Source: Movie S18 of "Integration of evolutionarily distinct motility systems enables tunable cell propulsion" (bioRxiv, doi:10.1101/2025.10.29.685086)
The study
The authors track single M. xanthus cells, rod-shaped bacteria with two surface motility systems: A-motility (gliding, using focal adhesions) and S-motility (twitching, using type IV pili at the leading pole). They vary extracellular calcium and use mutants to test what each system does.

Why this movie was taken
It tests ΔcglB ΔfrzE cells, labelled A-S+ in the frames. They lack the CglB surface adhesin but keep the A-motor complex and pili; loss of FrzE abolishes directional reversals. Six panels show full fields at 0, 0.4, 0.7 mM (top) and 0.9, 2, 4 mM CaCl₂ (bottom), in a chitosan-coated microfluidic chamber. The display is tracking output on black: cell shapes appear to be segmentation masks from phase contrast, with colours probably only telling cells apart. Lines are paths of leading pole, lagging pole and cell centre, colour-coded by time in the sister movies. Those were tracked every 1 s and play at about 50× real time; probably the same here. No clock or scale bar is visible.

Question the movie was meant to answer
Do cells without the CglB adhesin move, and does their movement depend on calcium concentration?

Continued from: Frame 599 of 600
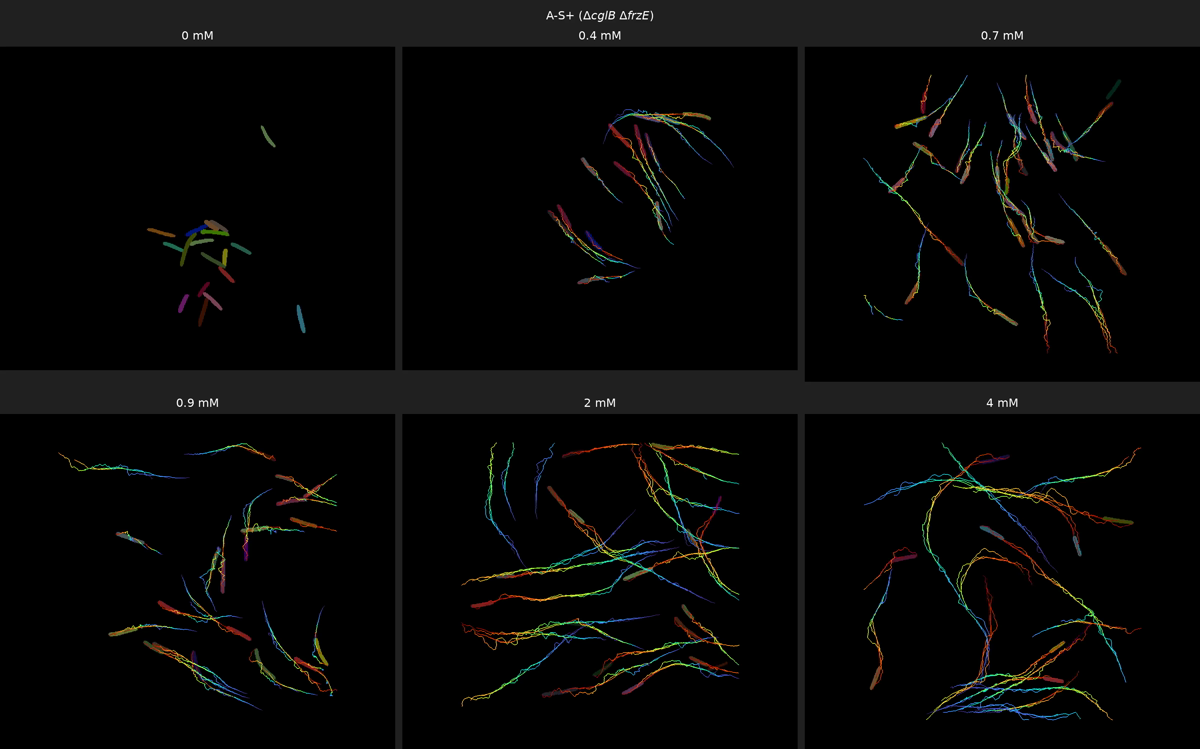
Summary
M. xanthus cells without CglB should get little traction from their A-motors, so type IV pili at the leading pole are the likely engine, extending, attaching and retracting to pull the cell. Without FrzE, each cell should keep the same leading pole. Times assume 1 s per frame, about 10 minutes in all.

By frame 77 (about 1.3 min), cells at 0.4–0.9 mM calcium had shifted a fraction of a body length, while many at 2 and 4 mM had moved about one. By frame 305 (5 min), high-calcium cells had made long paths, in mixed directions at 4 mM but mostly one way at 2 mM. From about frame 381, front-led turns became prominent, and by frame 457 (7.6 min) one 4 mM cell had swung nearly a quarter turn. At the end, many cells at 0.4–0.9 mM had travelled one to three body lengths, and the longest 2 and 4 mM paths were several more. Cells without calcium did not move, but their field is one recording of about 100 frames, replayed six times. I saw no clear reversals. Many cells left or entered at field margins, so counts are unreliable.

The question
Cells without CglB do move, and their movement depends on calcium. Frames 77 and 153 already separate the fields, and frame 599 shows the graded outcome: a typical cell covers 0.16–0.19 body length per minute at 0.4, 0.7 and 0.9 mM, and about 0.5 at 2 and 4 mM. The main step is thus between 0.9 and 2 mM, and neither the three lower levels nor the two higher ones are clearly distinguishable. The 0 mM field shows only about 100 s of stillness. Another movie of the study, with its own clock, supports a lasting stall: CglB-lacking cells at 0 mM keep their places for almost 15 minutes.

The movie answers only partly how strong the dependence is and why. There is one field per calcium level, fast cells leave, and about 94% of steps at 2 mM point leftward, so flow may bias heading there. No pili are visible, so the engine is inferred, and calcium could affect pili, adhesion or both. In other work calcium binding stabilises PilY1.1, a protein of the pilus tip (PMC8833165).

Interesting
1. Cells without calcium do not even wag. Their poles leave no weaving during the short recording, unlike those of moving cells. Either pili do not pull productively, or the body is stuck too firmly. In the sister movie of cells with an A-motor but no pili, cells at 0 mM still creep, so calcium-free cells are not always immovable. Confidence is moderate. Labelled pili would show whether they extend and retract; adding calcium during imaging would test whether the same cells start moving.

2. Well-separated cells travel, although S-motility on agar typically needs neighbours. Chitosan probably stands in for their polysaccharide, since PilA recognises glucosamine in it (PMC12691611). Confidence in isolated movement is high, in the cause moderate. Compare uncoated chambers and polysaccharide-deficient mutants, with a pilus-less control.

3. CglB may act as a brake on pili. In the sister movie of cells that keep CglB but lack the A-motor protein AglQ, typical travel per minute is 0.03 body length at 0.7 mM, 0.06 at 0.9 mM and 0.16 at 2 mM, against 0.18, 0.16 and 0.54 here; at 4 mM the two are close (0.41 and 0.49). Losing CglB probably loosens the body, so that weaker pilus pulls already move it and off-axis pulls may swing it. Confidence in front-led turning is high, in the brake moderate, with one field each and different mutants. Deleting cglB in the aglQ mutant, while imaging pili, would test it.

